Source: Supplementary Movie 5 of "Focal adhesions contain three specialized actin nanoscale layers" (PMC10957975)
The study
The authors ask what two tropomyosins (actin-filament-binding proteins), Tpm1.6 and Tpm3.2, do at focal adhesions, the structures that link a cell to the extracellular matrix. They use human osteosarcoma U2OS cells, remove the proteins by CRISPR/Cas9, and compare the cells with wild type.

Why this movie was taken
It shows a Tpm1 knockout cell (lacking Tpm1.6 and the closely related Tpm1.7) on fibronectin-coated glass (10 µg/ml); companion movies show a wild-type and a Tpm3 knockout cell. The same field is shown twice: left, LifeAct-TagGFP2, marking actin filaments; right, miRFP670-paxillin, marking focal adhesions. Both are greyscale. Imaging is by ring-TIRF microscopy, which shows only what lies close to the glass. One image every 30 s; the printed clock runs from 0.0 to 60.0 min. Playback 20 frames/s. Scale bar 10 µm.

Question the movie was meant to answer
In a cell without Tpm1, where are the focal adhesions, how large are they, and how do they change over time as the cell moves?

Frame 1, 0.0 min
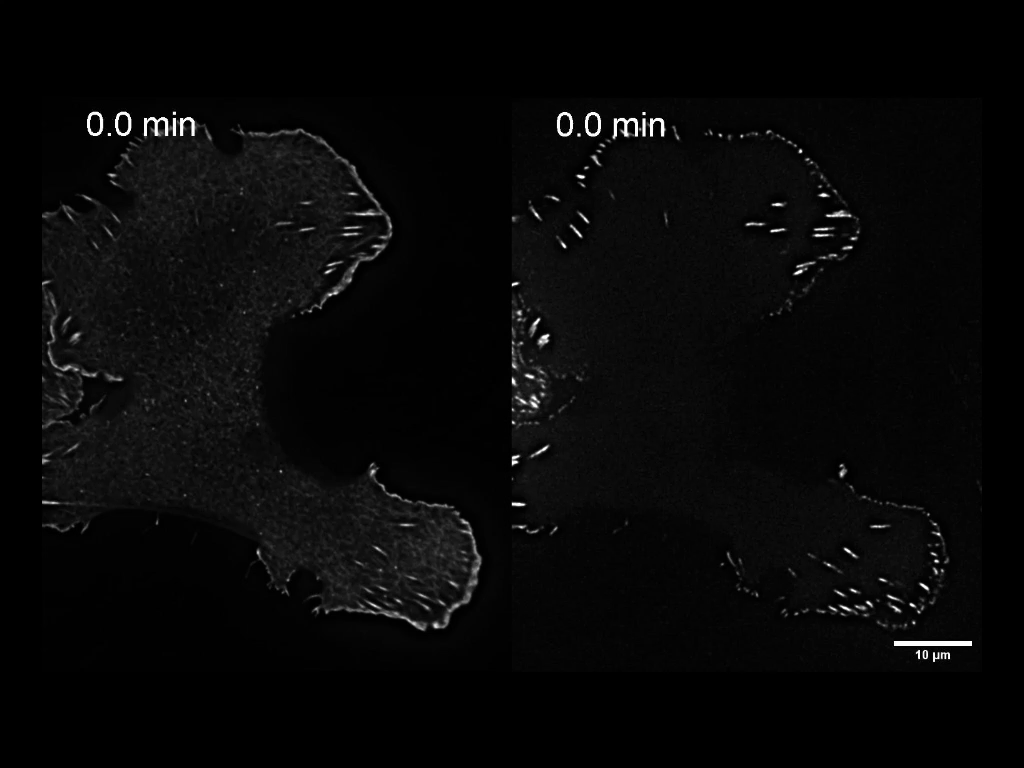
A migrating cell pushes its edge forward by polymerising branched actin and grips fibronectin through integrins. Paxillin joins these contacts early, as small nascent adhesions, some of which elongate as actin bundles and myosin II pull on them, while others disassemble. Tropomyosins coat actin filaments and influence which proteins, including myosin and cofilin, can act on them. With Tpm1.6 and Tpm1.7 missing, the movie asks where adhesions form, how large they grow and how long they last.

At the start, the cell extends two broad lobes joined by a concave edge. A thin LifeAct-rich band lines much of both lobes, probably lamellipodial actin, and dot-like paxillin contacts along it fit nascent adhesions. Just behind, adhesions have elongated to roughly 2–3 µm in the upper lobe and mostly 1–2.5 µm in the lower one. Many overlap a short actin bundle aligned with them, which suggests they bear tension. The concave edge and most of the cell's underside lack paxillin clusters, so grip is concentrated at the margins: in both lobes, as a row of streaks along the opposite upper margin, and most densely at the far side of the cell. There a LifeAct-lined front packed with paxillin abuts the cell body across a narrow gap, so it may belong to a neighbouring cell. The interior holds a fine actin meshwork and few long stress fibres, although TIRF would miss bundles rising away from the glass. One frame cannot show which edges are advancing, or whether this pattern stems from losing Tpm1.

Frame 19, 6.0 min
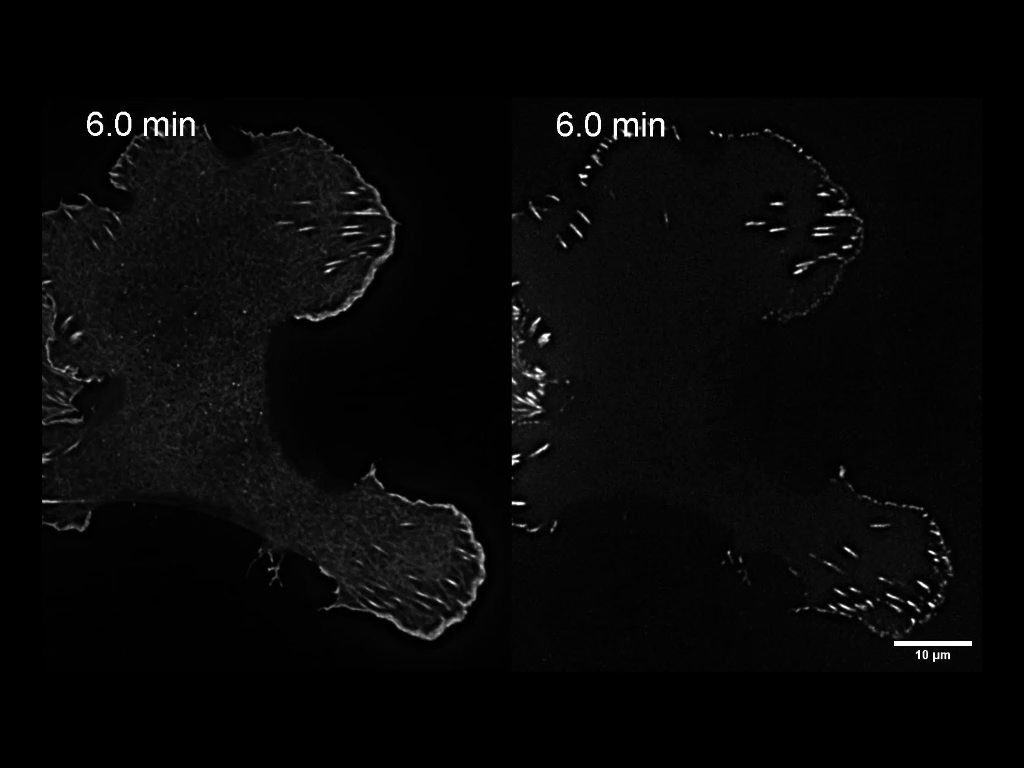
The cell is extending both lobes by pushing its edge past adhesions that stay put. The advance is uneven: the upper lobe's lower flank moves out about 2–3 µm and fills into a rounded front, while its tip and the lower lobe's outer edge gain roughly 1 µm or less. This confirms that the LifeAct-rich rim is protrusive, probably driven by branched actin assembly.

Paxillin dots reappear along the advanced flank, so new contacts form as the edge moves. None there has yet become a long adhesion, perhaps because actin bundles have not engaged them. The elongated adhesions behind the tip barely move or change length, so they remain anchored to fibronectin, and losing Tpm1 does not prevent minutes-long adhesion here.

On the lower lobe's inner, trailing flank, the membrane withdraws and leaves branched, actin-containing retraction fibres still dotted with paxillin, suggesting the cell body pulled away before those grips released. The adhesion-free concave edge hardly moves.

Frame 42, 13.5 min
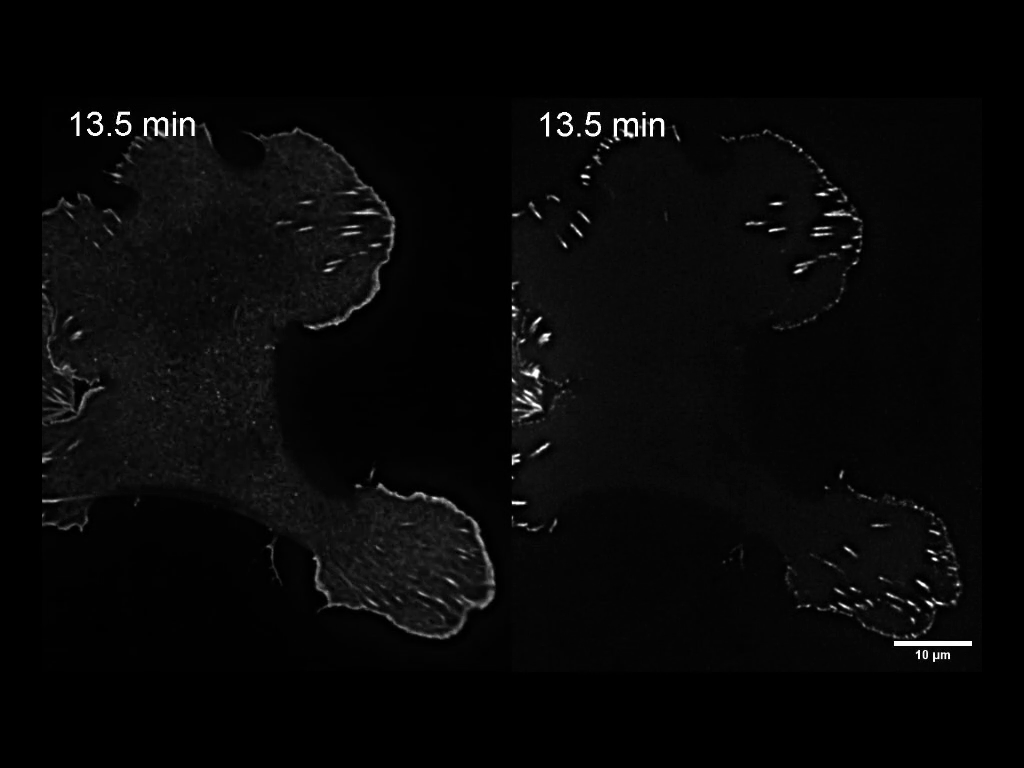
The lower lobe is spreading on several sides while its link to the cell body thins from about 9.5 to 7 µm. Its outer and upper edges gain 1–2 µm, and the flank nearest the neck, which had been trailing, has reversed: it fills in as a LifeAct-rich, paxillin-dotted front, so local actin assembly now probably outpaces retraction there. Where the neck pulls in on its concave side, it leaves a paxillin-positive fibre behind. The older retraction fibres on the opposite side thin and lose paxillin, consistent with slow adhesion disassembly.

The lower front also becomes notched, perhaps because protrusion stalls locally, and beside the notch a paxillin contact that was about 1 µm long becomes a streak of nearly 2 µm. Contacts therefore still mature without Tpm1. In the upper lobe, the long adhesions persist almost unchanged and a few contacts at the nearly stationary edge just above the tip begin to lengthen, while dots along the lower flank follow a further advance of about 1 µm without elongating. Advance alone therefore does not mature contacts here. At the cell's opposite upper margin, the rim loses LifeAct and withdraws between adhesions that still hold, leaving spikes. The adhesion-free concave edge creeps outward by about 1 µm, and the underside recedes by a similar amount.

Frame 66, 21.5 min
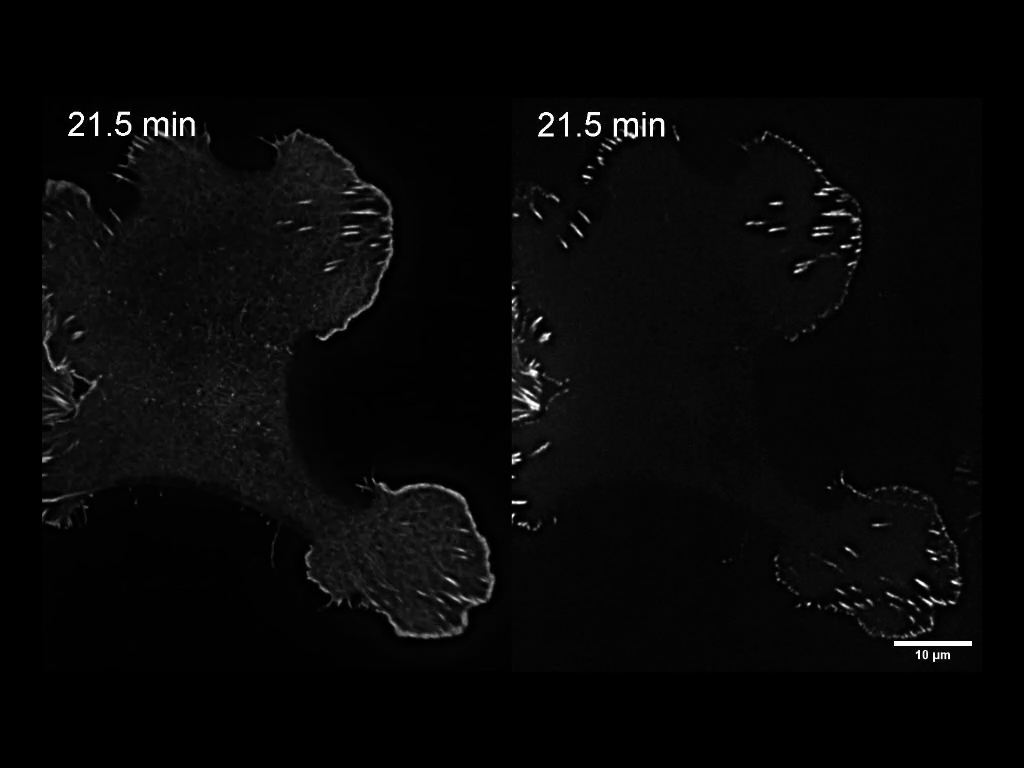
The cell keeps most grip sites fixed while its margins switch between protrusion and retraction. The upper lobe's lower flank gains about 1 µm more, with new paxillin dots at its edge that still do not elongate. Around the tip, where the edge has hardly moved, several dots have become streaks of 1–2 µm. The long adhesions behind them have held position for over 20 minutes, so without Tpm1 this cell can still sustain stable adhesions.

The lower lobe's upper edge gains about 1.5 µm and stops near 20 min, leaving a row of dots fixed where the edge stood before. Contacts at its slowing outer corner elongate, so maturation again coincides with slowing. Its inner flank pushes out about 1 µm, then stalls: its rim loses LifeAct and becomes scalloped, suggesting actin assembly has slowed. From about 15–17 min, faint paxillin streaks without matching LifeAct appear some 3 µm beyond the lobe, probably adhesions of another cell.

At the far upper margin, the outermost part of the withdrawn rim refills with a smooth front and fresh paxillin dots, while the spiky stretch beside it stays drawn back. The adhesion-free concave edge advances nearly 2 µm without a LifeAct-rich rim and the underside recedes about 1 µm, so part of the cell body shifts sideways. The neck also narrows further, from about 7 to 5 µm, because the concave bay cuts into the lobe's upper corner.

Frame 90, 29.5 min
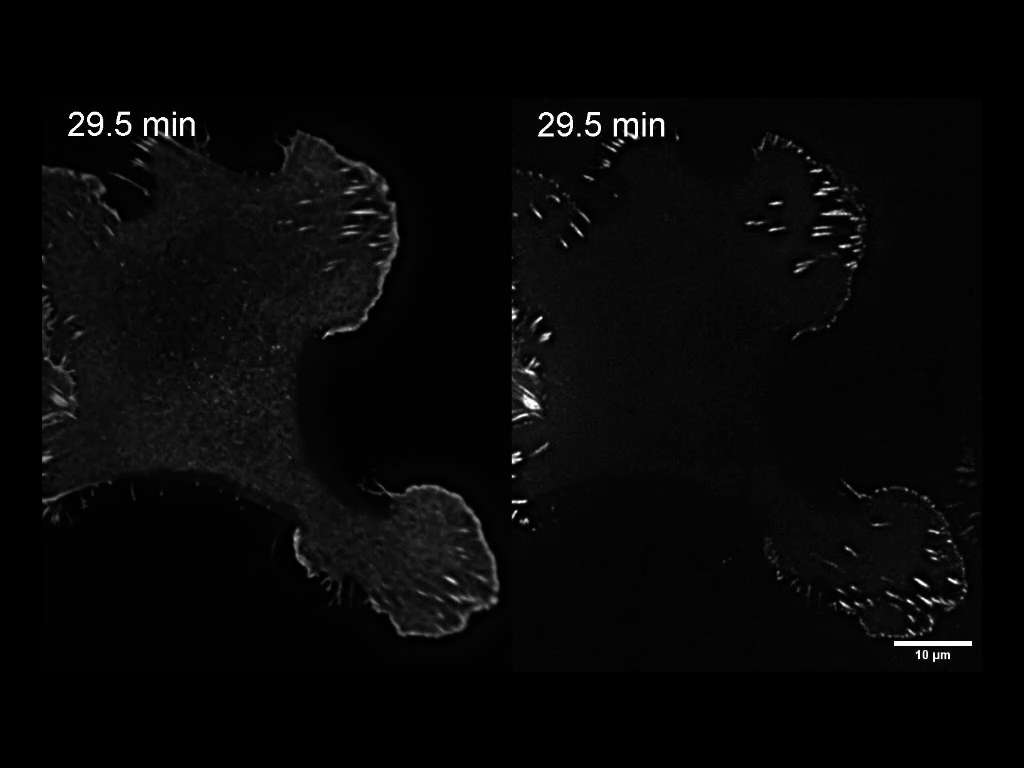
The cell is reshaping by switching the direction of its protrusions, while contacts elongate where an edge has nearly stalled. At the end of the upper lobe's upper margin that faces the retracting cell edge, paxillin dots have become short streaks with aligned LifeAct bundles, probably as myosin pulls on newly engaged actin. Nearer the tip, that margin starts to protrude just before 29.5 min and gains up to 2 µm. The older long adhesions have now held for almost 30 minutes, although the innermost has split into two shorter pieces.

On the lower lobe, contacts near the outer corner keep lengthening as the outer edge slows. The flank that had stalled by the neck resumes, pushing about 1.5 µm back toward the cell body behind a LifeAct-rich rim. The adjoining underside withdraws, drawing its spikes longer, with paxillin still marking some of them. The lobe's upper corner also pulls in, leaving a forked, paxillin-positive retraction fibre.

At the far upper margin, the front that refilled keeps extending, while the spiky stretch beside it withdraws another 2 µm or so and is left tethered by long actin fibres. Most of its paxillin streaks persist at the fibre ends. The adhesion-free concave edge gains another 1 µm or so while the opposite edge recedes, and the neck now roughly holds its width, so for the moment it drifts sideways rather than thins.

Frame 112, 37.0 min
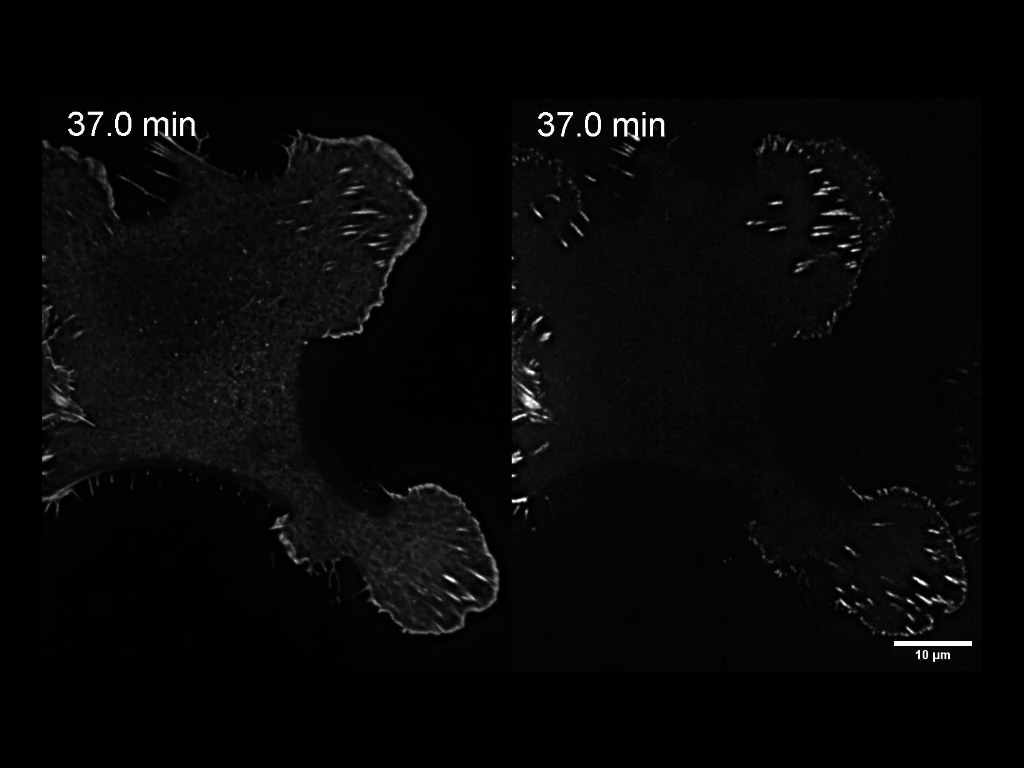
The upper lobe has shifted its growth from its lower flank to its tip and upper margin. These advance about 4 µm in 7.5 minutes, with LifeAct enriched along the moving rim, while the lower flank stalls, becomes scalloped, and begins to form short paxillin streaks near its corner. Small, dim paxillin dots populate the new ground, while longer adhesions stay put and are left farther behind the front. That fits new contacts forming under fresh lamellipodial actin while established ones remain anchored; some of these have now lasted 37 minutes without Tpm1.

The lower lobe's outer edge barely moves, and contacts there have elongated to about 2 µm or more on thicker actin bundles, again linking stalling to maturation. Beside the neck, its inner flank extends another 2 µm or so, then its rim turns ragged and folded, perhaps because protrusion is faltering. The underside next to it withdraws, separating this small flap from the main lobe.

At the far upper margin the cell retracts up to 3 µm farther, stretching actin fibres, while the neighbouring protrusion advances. Not every grip holds here: one paxillin streak slides about 3 µm inward with the retracting edge, trailing faint paxillin, probably because tension drags it as its outer end disassembles and its inner end is rebuilt. Sideways neck drift has slowed, as the concave edge gains less than 1 µm.

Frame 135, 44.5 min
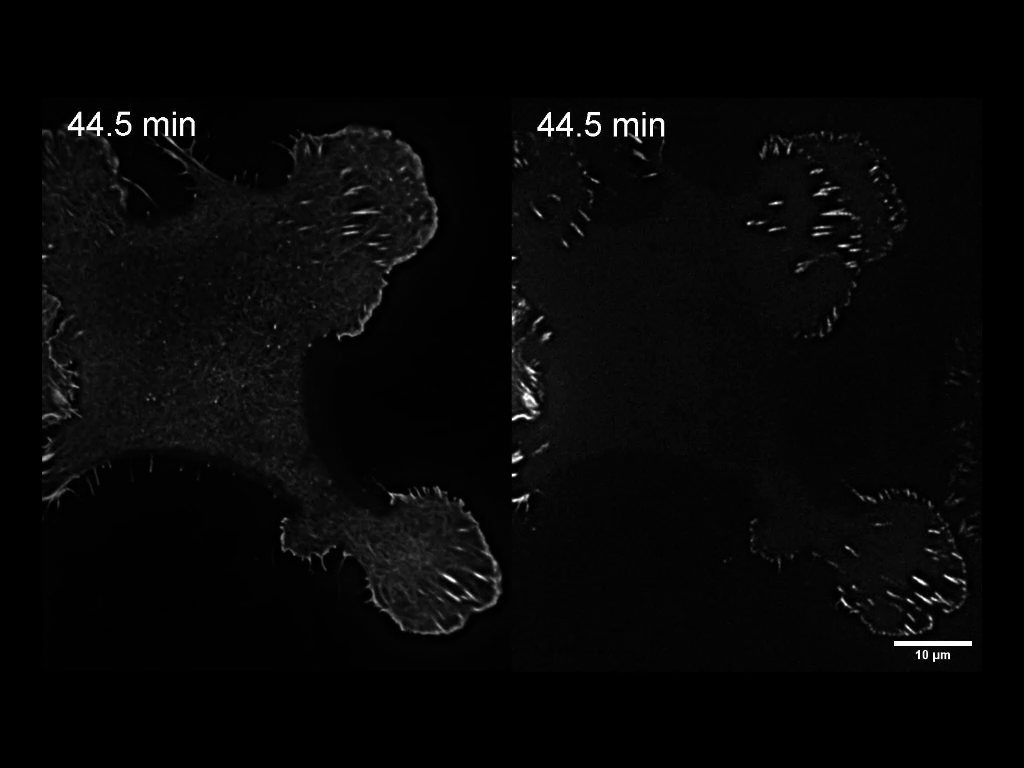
The cell keeps extending the upper lobe, more slowly and unevenly, while its stalled margins keep forming short adhesions. The tip gains about 1.5 µm and the shoulder above it about 2 µm; the rim crumples near 40 min, then smooths, suggesting protrusion falters before actin assembly recovers. Behind this front, some paxillin dots brighten into short streaks, while the long adhesions farther back hold at 44.5 min.

The lobe's lower flank stays put, and its short streaks become clearer. The lower lobe's large outer adhesions persist on thick actin bundles, while its upper edge loses its smooth rim and withdraws up to 1 µm, leaving LifeAct spikes over paxillin streaks. Contact elongation thus again accompanies stalling, probably because myosin pulls on actin that no longer drives the edge outward.

The flap by the neck briefly regains a LifeAct-rich rim, then becomes spiky, with no net gain. At the far upper margin, the sheet narrows toward a bundle of retraction fibres: several paxillin streaks there draw together into one, and the sliding streak moves about 3 µm farther inward, roughly 0.4 µm per minute. Retraction therefore drags grips along here, while those inside the lobes stay anchored. The cell body's underside recedes 1–2 µm while the concave edge creeps outward, so the neck still drifts sideways.

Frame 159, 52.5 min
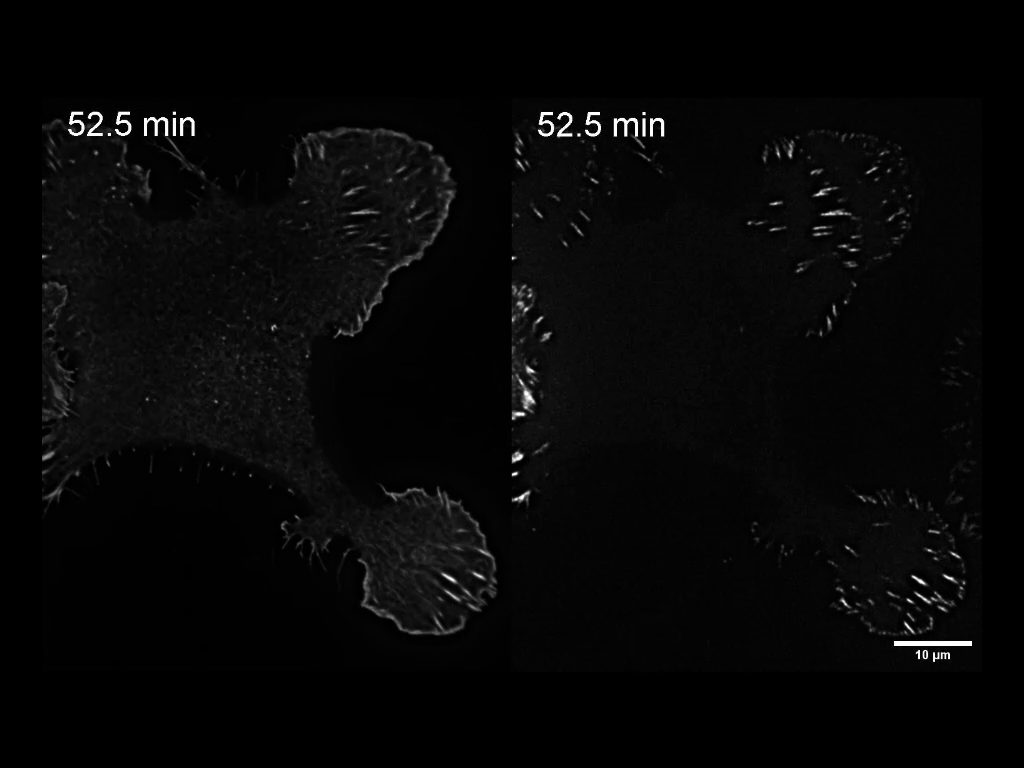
The cell keeps pushing the upper lobe's tip and shoulder forward, while its least active flap collapses. The leading rim gains up to about 3 µm over 8 minutes, turning briefly spiky near 51 min before a smooth LifeAct-rich front returns, so protrusion again falters and recovers. Small paxillin contacts lag slightly behind the new edge, and the long adhesions farther back stay anchored, now for over 52 minutes. The notch beside the tip begins to fill in, while the nearly stationary lower flank keeps short paxillin streaks, strengthening the link between stalling and elongation.

The flap by the neck loses its broad sheet and shrinks to branched actin spikes with only faint paxillin dots, probably because weak, immature contacts could not resist retraction. The lower lobe retains its large adhesions but begins to give ground: its upper edge withdraws 1–2 µm before partly recovering, and its outer corner becomes notched between adhesions.

At the far upper margin, the retracting sheet is reduced to a branched, paxillin-positive retraction fibre. The streak that had been sliding moves about 1 µm more, shrinks and is gone by 52.5 min, so it disassembles once it has been dragged in. The neighbouring protrusion advances about 2 µm. The concave edge creeps outward about 1 µm as the underside recedes, continuing the sideways drift.

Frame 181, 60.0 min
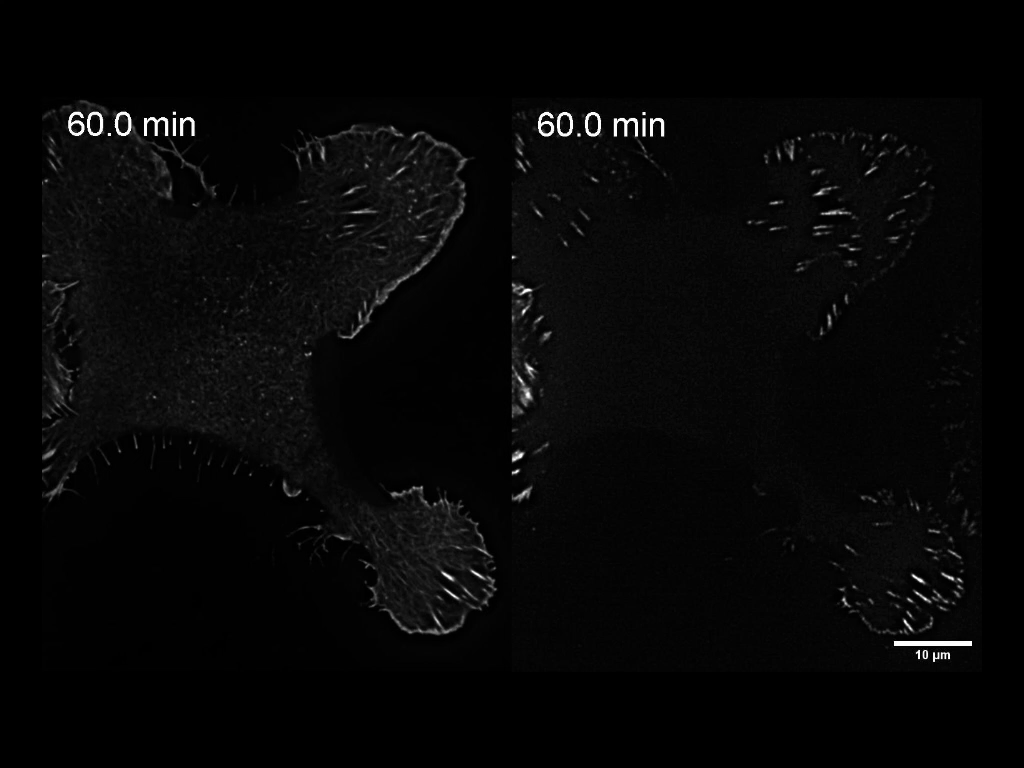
The cell restarts protrusion along the upper part of the upper lobe's stalled lower flank. This stretch gains up to about 2 µm, mostly after 56 min, fills its indentation and becomes a nearly straight LifeAct-rich front by 60 min, while the tip gains little more than 1 µm. The flank's corner near the concave edge stays put and keeps its short paxillin streaks, while faint paxillin dots follow the moving edge. Some dots behind the tip have also become streaks, so maturation continues as the tip slows.

The lower lobe keeps its large outer adhesions, but its inner flank withdraws 1–2 µm and both this flank and its upper edge are spiky, with fewer small paxillin contacts. The neck flap retracts farther, leaving thin actin fibres. The cell body's underside recedes about 2 µm and draws out longer fibres, while the concave edge barely moves, so sideways drift has given way to narrowing.

Several central adhesions in the upper lobe have lasted the whole hour, the longest still 3–4 µm. Others have dimmed well beyond the slight loss of diffuse paxillin signal, and the innermost are shorter or split, so slow disassembly is under way. Losing Tpm1 therefore does not abolish stable adhesion here, though one cell cannot show whether adhesion size, position or lifetime is altered.

